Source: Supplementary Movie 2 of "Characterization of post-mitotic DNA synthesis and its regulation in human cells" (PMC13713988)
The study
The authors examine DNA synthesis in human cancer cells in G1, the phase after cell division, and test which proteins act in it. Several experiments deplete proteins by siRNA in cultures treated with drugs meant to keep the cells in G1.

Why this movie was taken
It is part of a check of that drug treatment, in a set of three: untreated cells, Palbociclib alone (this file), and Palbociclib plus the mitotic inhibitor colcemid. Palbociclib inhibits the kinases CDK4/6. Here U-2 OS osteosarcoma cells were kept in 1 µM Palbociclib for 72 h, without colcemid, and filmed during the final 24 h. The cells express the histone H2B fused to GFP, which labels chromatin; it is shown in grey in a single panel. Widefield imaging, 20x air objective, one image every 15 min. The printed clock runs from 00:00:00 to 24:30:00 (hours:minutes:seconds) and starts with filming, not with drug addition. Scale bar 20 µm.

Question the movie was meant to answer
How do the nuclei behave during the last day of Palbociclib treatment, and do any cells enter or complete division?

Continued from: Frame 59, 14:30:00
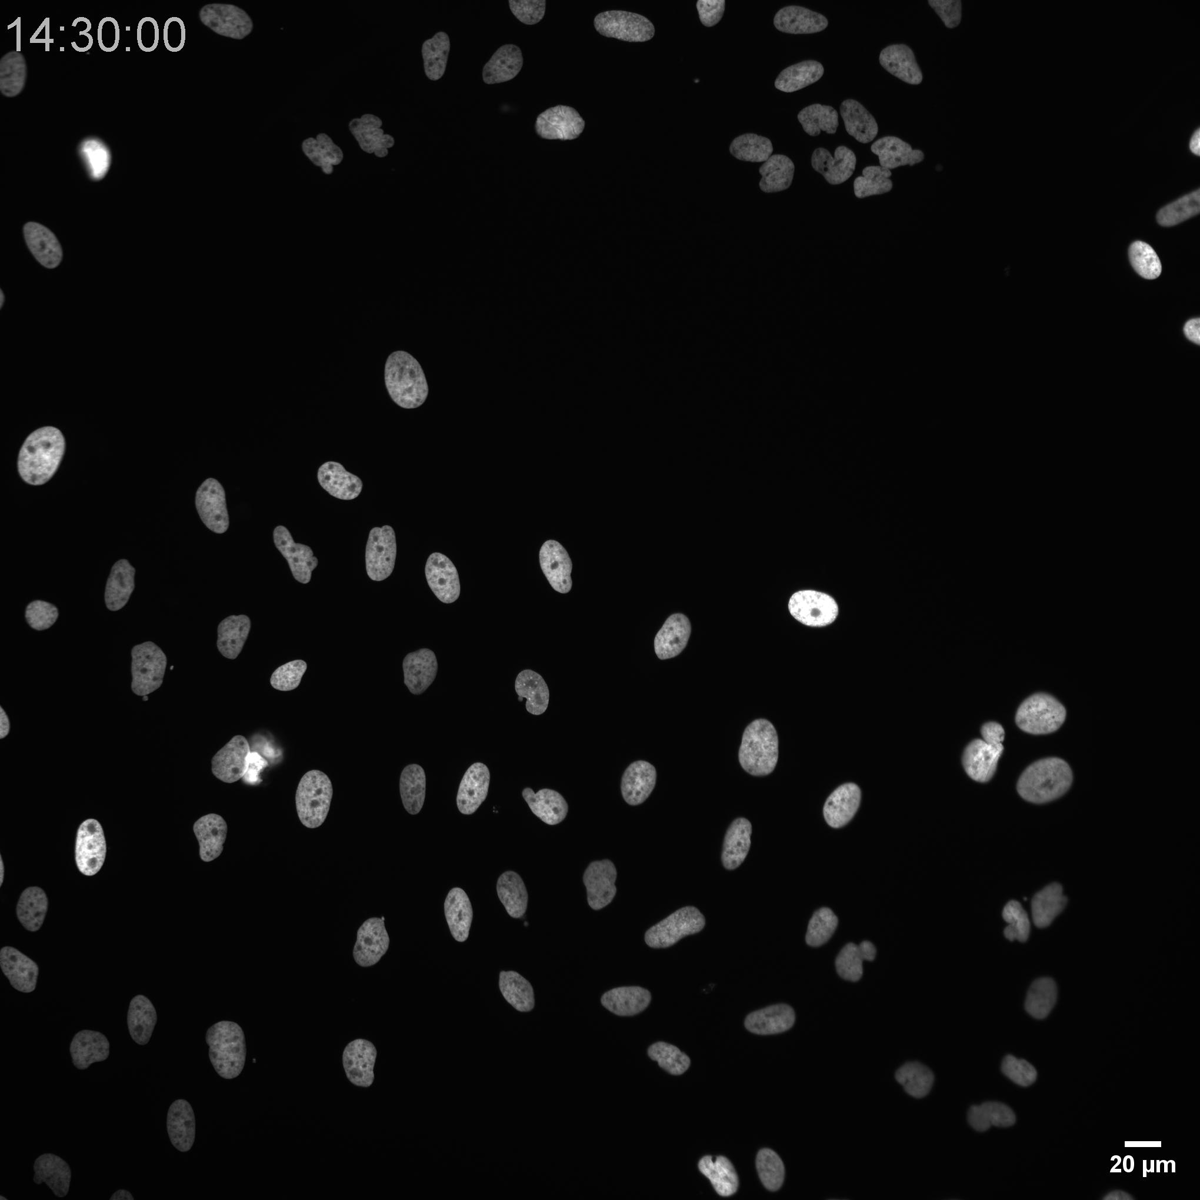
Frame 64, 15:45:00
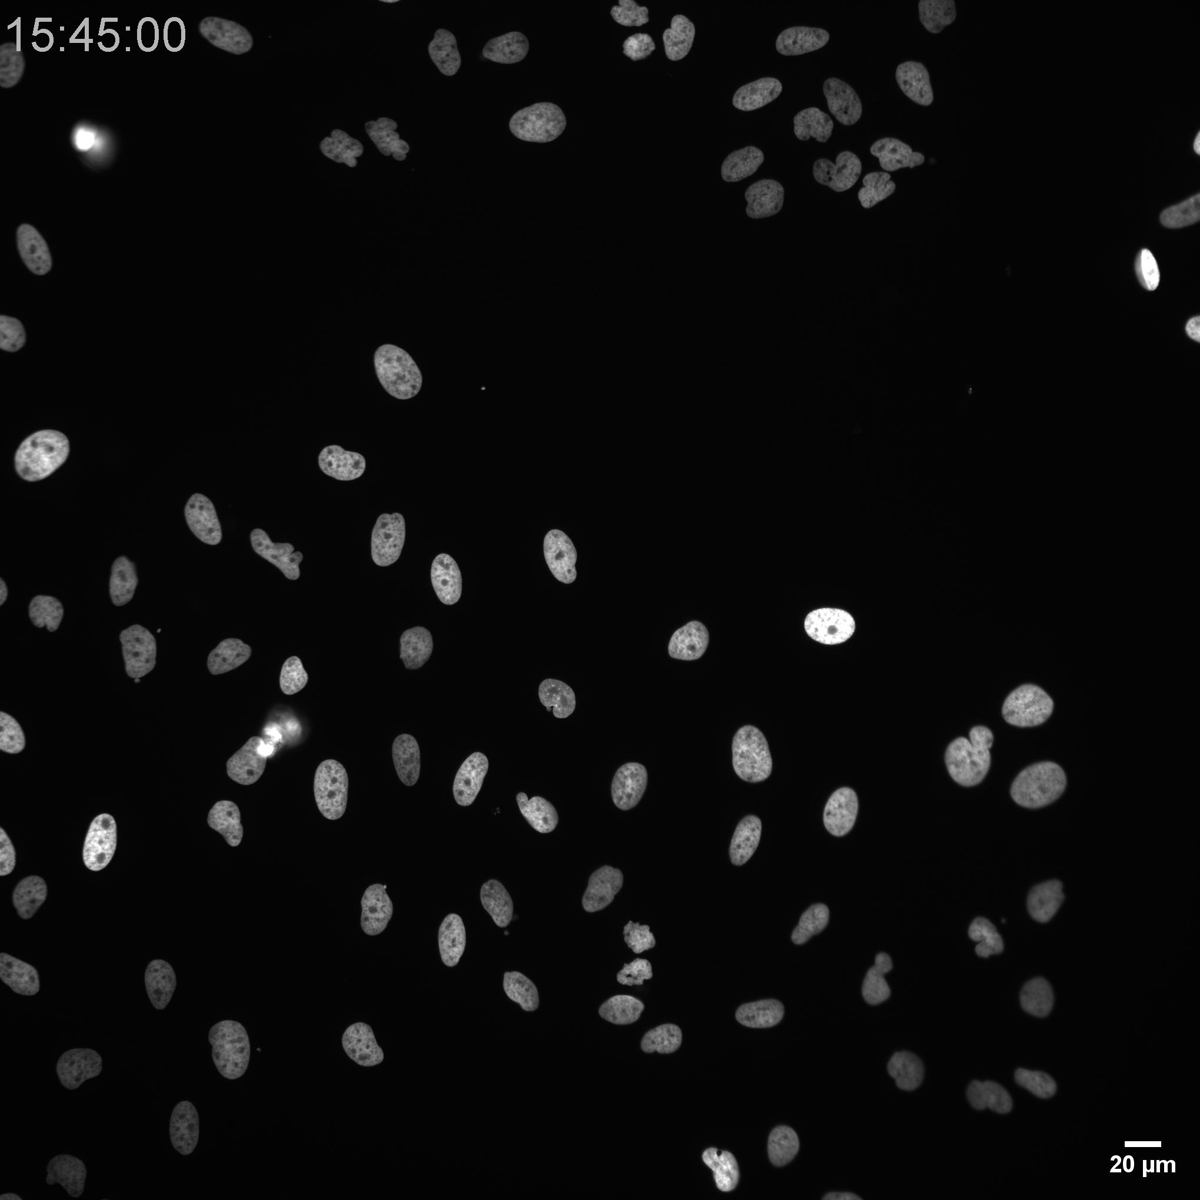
The leak in the G1 block continues: two more cells divide about 63 h into Palbociclib, bringing the total to eleven clear divisions. One lies in the lower central group, the other near the top edge. Both have granular prophase chromatin at 15:00, a dense metaphase plate at 15:15, anaphase masses at 15:30 and small, ragged, decondensing daughters by 15:45. Such rapid passage again implies efficient chromosome attachment, followed by prompt loss of CDK1 activity. These cells are roughly half a millimetre apart, so near-synchrony alone is weak evidence for kinship in the earlier clusters.

The bright cell at the upper left becomes a blurred ball at 14:45 and separates into two bodies by 15:00. They shift to different heights, one sometimes a halo behind the other, as a tilted anaphase in a rounded, weakly attached cell would. Yet 45 minutes later one remains very dense, whereas other daughters decondense within about 15 minutes, so apoptosis is not excluded and I leave it uncounted. In the left-hand group, the clumped chromatin remains in rounded, dense fragments, further supporting apoptosis. Most other nuclei remain in interphase.

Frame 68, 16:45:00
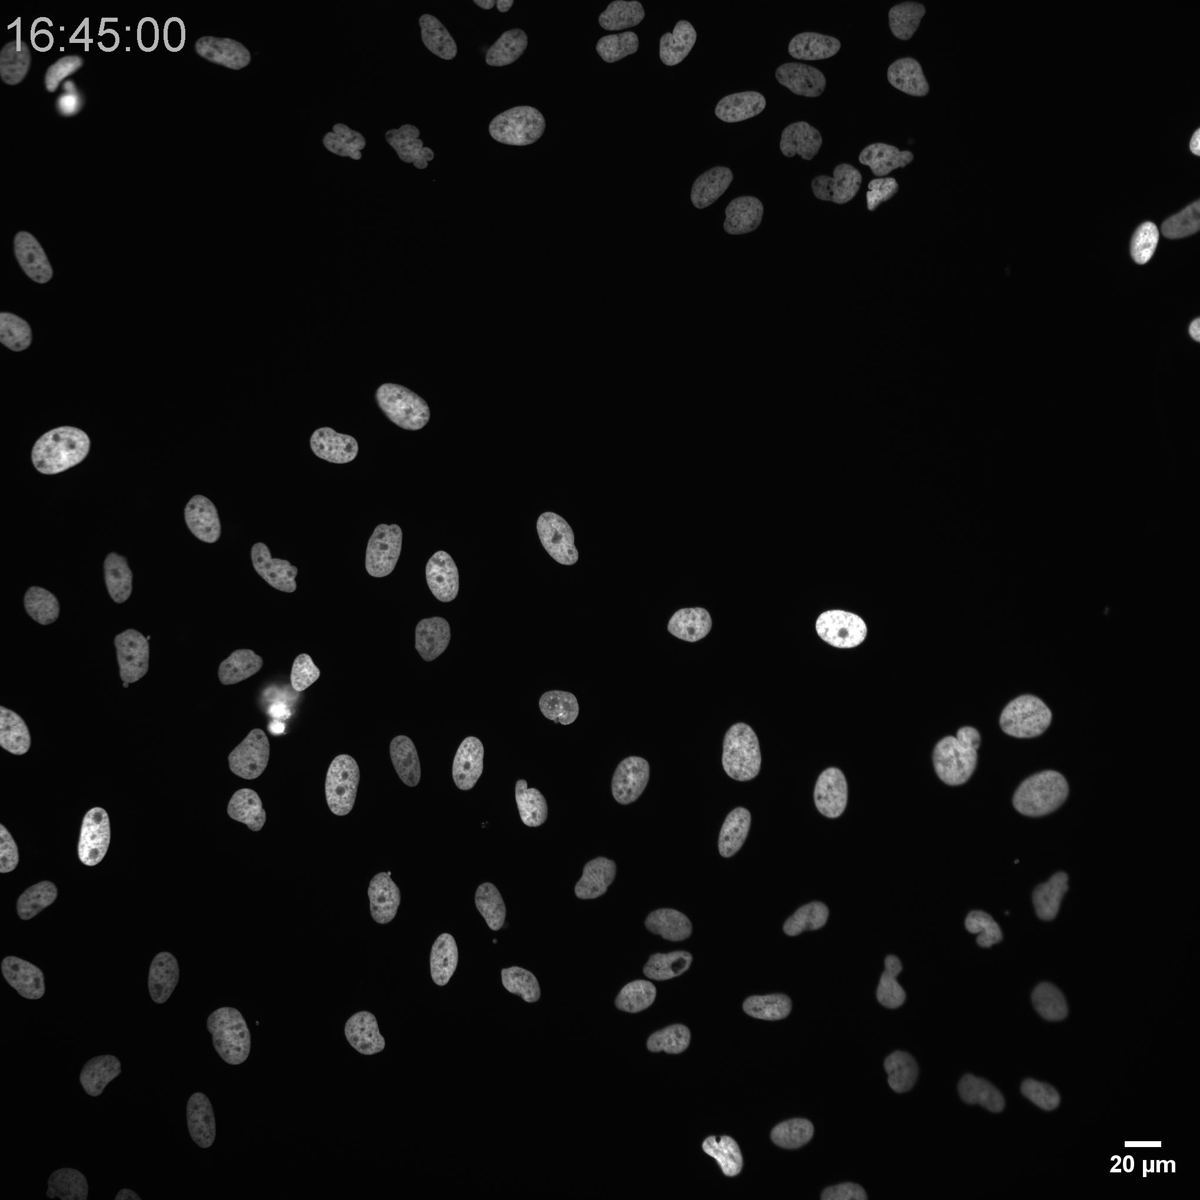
The G1 block admits no further clear mitosis in this hour, but the unresolved cell at the upper left now looks like a division. Its chromatin forms two elongated, side-by-side bodies at 16:00. One then dims and spreads into a curved nucleus by 16:45, as a daughter re-forming its nucleus would. Together the two bodies carry about as much H2B-GFP as the single nucleus that condensed, so both could come from that one cell. The partner stays round and dense, perhaps a daughter still rounded above focus or a dying one, so I call this a probable division, beside eleven clear ones.

The daughters of the two latest divisions go from ragged to smooth ovals within the hour, as expected when nuclei re-form and import protein. One encloses a dark gap, perhaps a large nucleolus or an infolding. By contrast, the fourth division's daughters remain deeply lobed after more than seven hours, strengthening the case for a lasting defect.

In the left-hand group, the dense fragments move away from an intact interphase nucleus they had overlapped, and after five hours still form no daughters, consistent with apoptosis. Most other cells stay in interphase.

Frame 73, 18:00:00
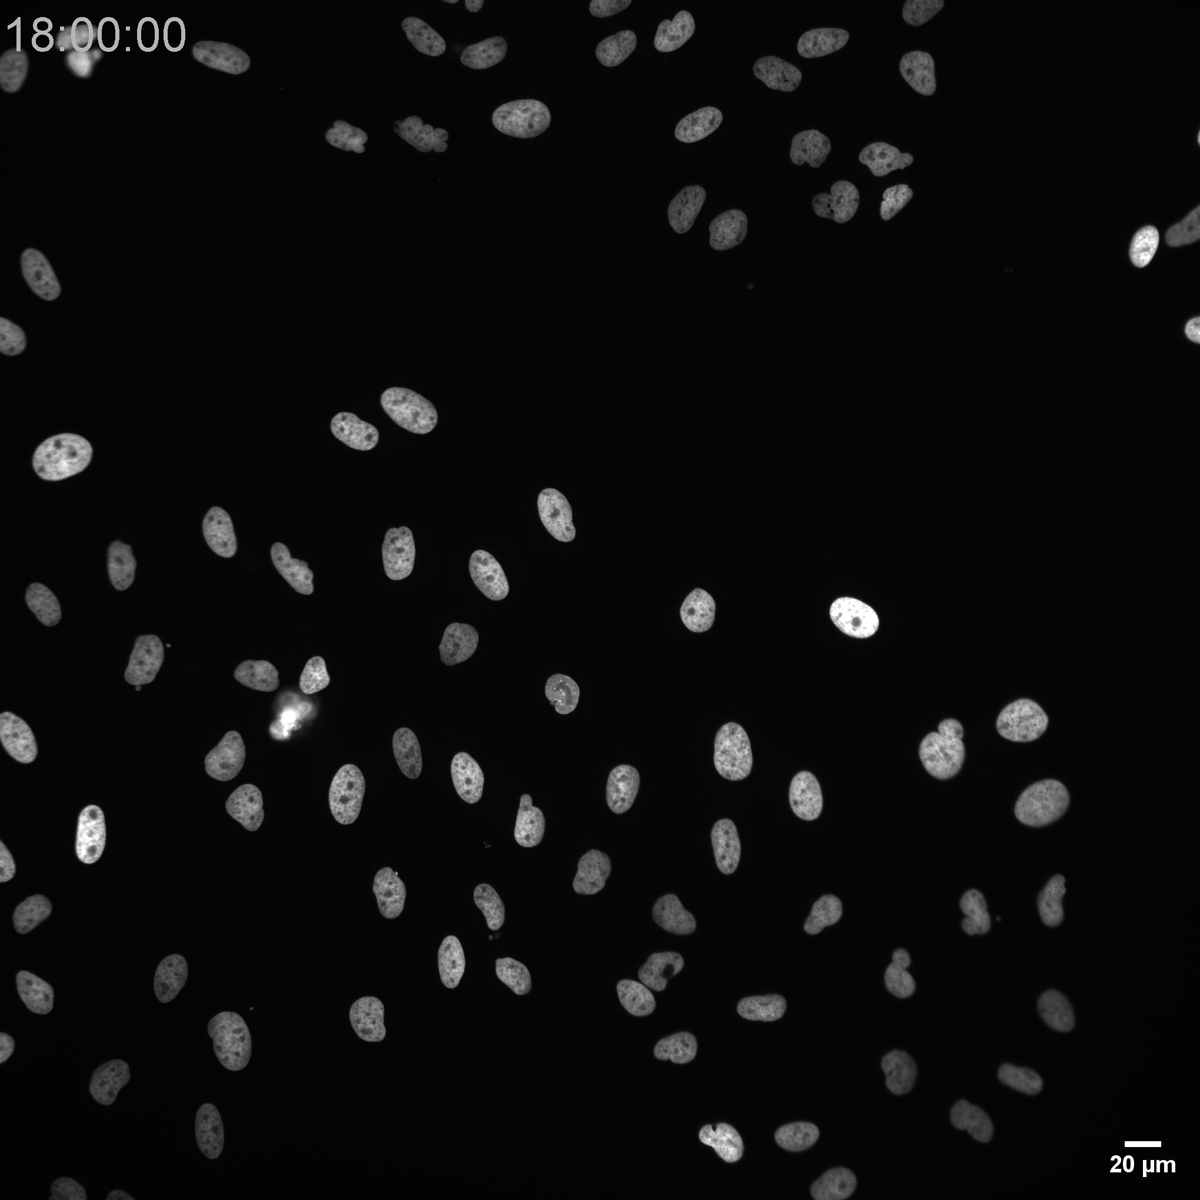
The G1 block holds through this interval: about 66 h into Palbociclib, no cell newly condenses its chromatin, forms a metaphase plate or separates anaphase masses, so the count stays at eleven clear divisions and one probable. Escapes have come in bursts with quiet stretches between, and with so few events that pattern could be chance.

One recent daughter in the lower central group clarifies its own shape. The dark gap its chromatin enclosed now opens to the nuclear edge, leaving a C-shaped nucleus, which favours an infolding or ring-like re-formation over the large nucleolus I had offered. The fourth division's daughters keep their deep lobes after more than eight hours, one stretched into a chain of lobes, so the defect looks stable.

At the upper left, the dense partner of the curved nucleus stays bright and blurred without clearly decondensing, so that division remains only probable. The left-hand group's apoptotic-looking fragments bunch together but still form no daughters.

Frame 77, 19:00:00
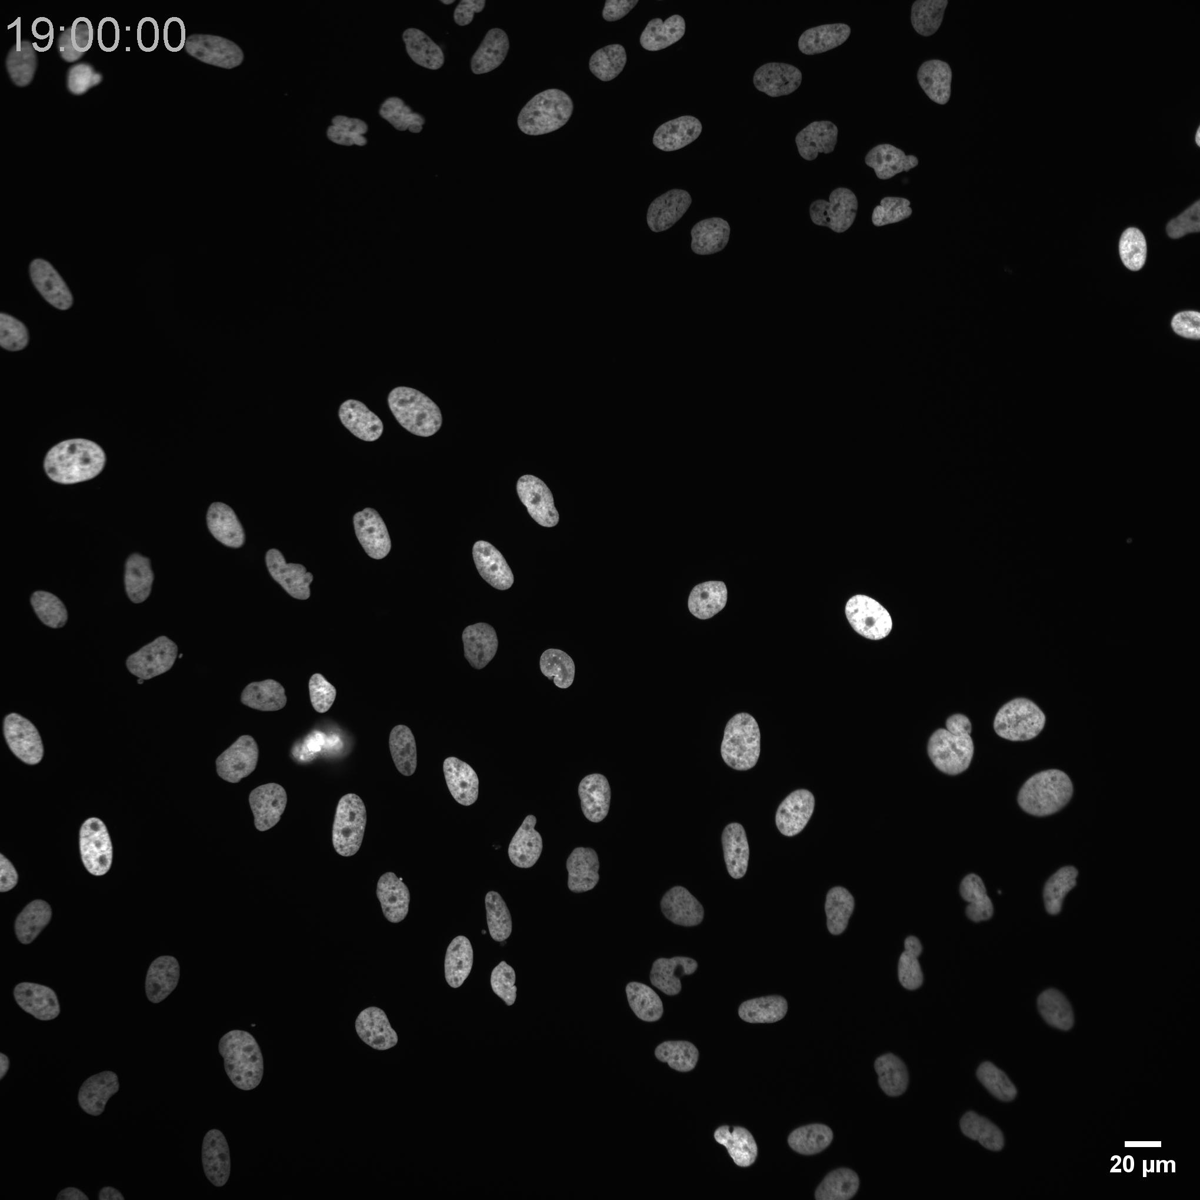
The G1 block holds for another hour, about 67 h into Palbociclib: no nucleus newly condenses, aligns or separates its chromatin, so the count stays at eleven clear divisions and one probable.

At the upper left, the dense partner of the curved nucleus becomes somewhat dimmer and sharper-edged, with a small side bud. It may be a daughter slowly flattening and decondensing, which strengthens the case for that probable division, but a shrunken dying nucleus remains possible.

The C-shaped daughter in the lower central group opens further into a hook, again fitting an infolding or ring-like re-formation. The notched nucleus in the central group also bends more deeply around its indentation, so whatever presses on or folds its envelope still acts.

The fourth division's chain of lobes shortens but does not smooth, suggesting the overall outline follows cell shape while the lobes themselves are stable. The apoptotic-looking fragments stay bunched and blurred, without forming daughters.

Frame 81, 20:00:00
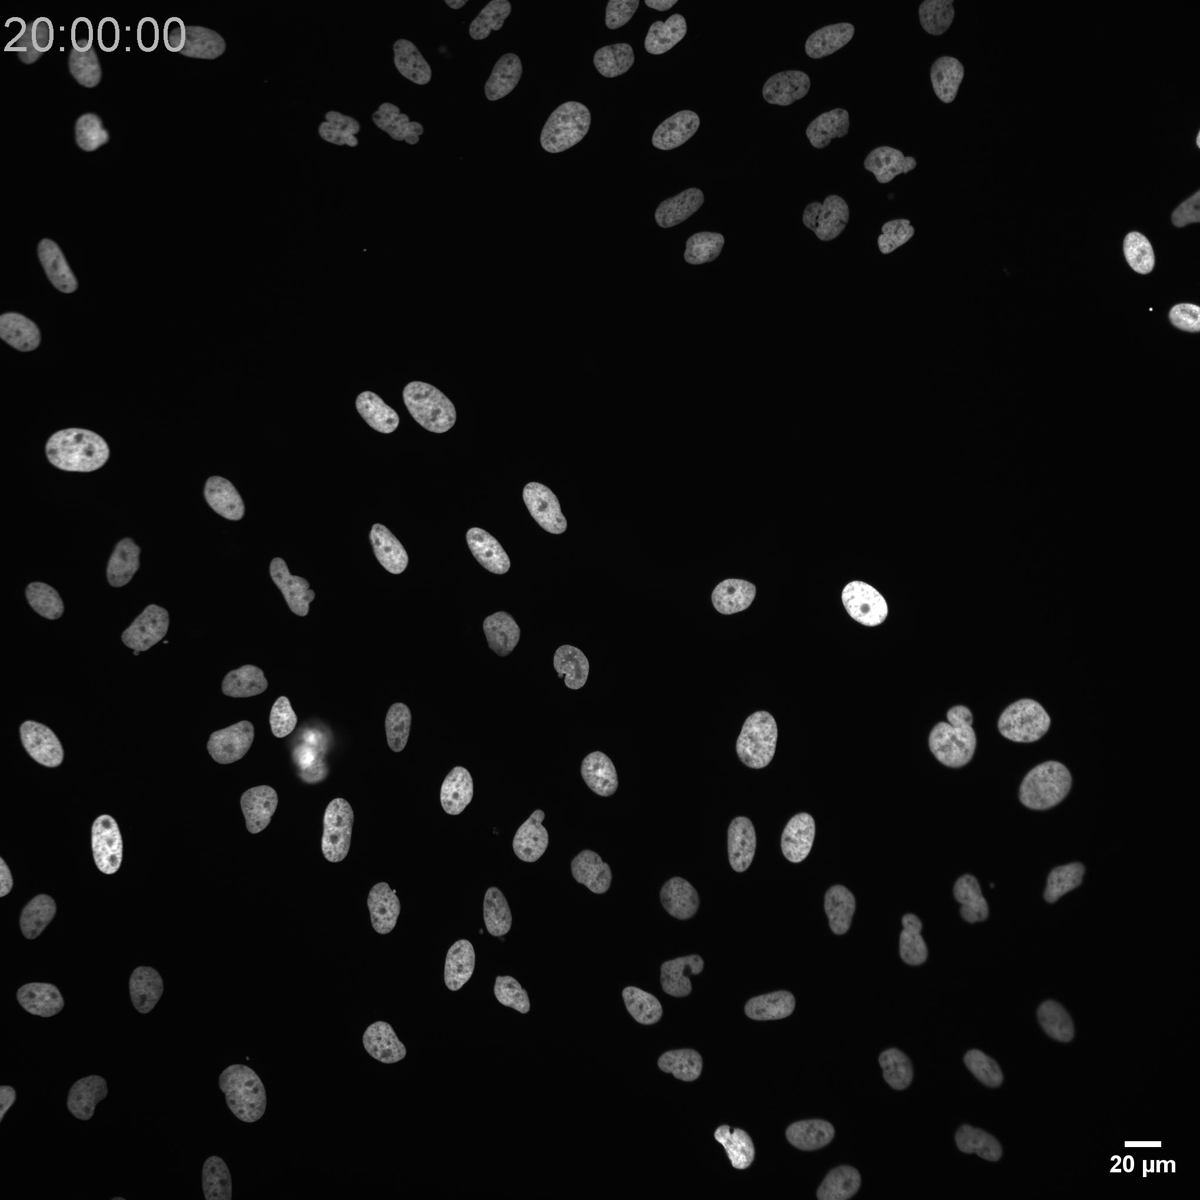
The G1 block holds for a third consecutive hour, about 68 h into Palbociclib. No nucleus newly condenses or separates its chromatin.

The dense partner at the upper left now dims and spreads into a larger, textured nucleus with a side bud as its cell travels roughly 30 µm. A dying, shrunken nucleus would not be expected to recover like this. Its total H2B-GFP is a little over half of what the single nucleus held before it condensed, and the curved partner is also textured now. The cell at the upper left therefore divided around 15:00, one daughter being slow to flatten and decondense. That makes twelve clear divisions.

The apoptotic-looking fragments swing round together between 19:15 and 19:30 and stay bunched. They probably belong to one loosely attached remnant, and after eight hours still form no daughters.

The fourth division's chain of lobes lengthens again with its lobes intact, supporting a lasting defect in nuclear shape. In the central group, an interphase nucleus gains a dark crease that persists, probably an envelope fold, while the hooked and notched nuclei keep their indentations.

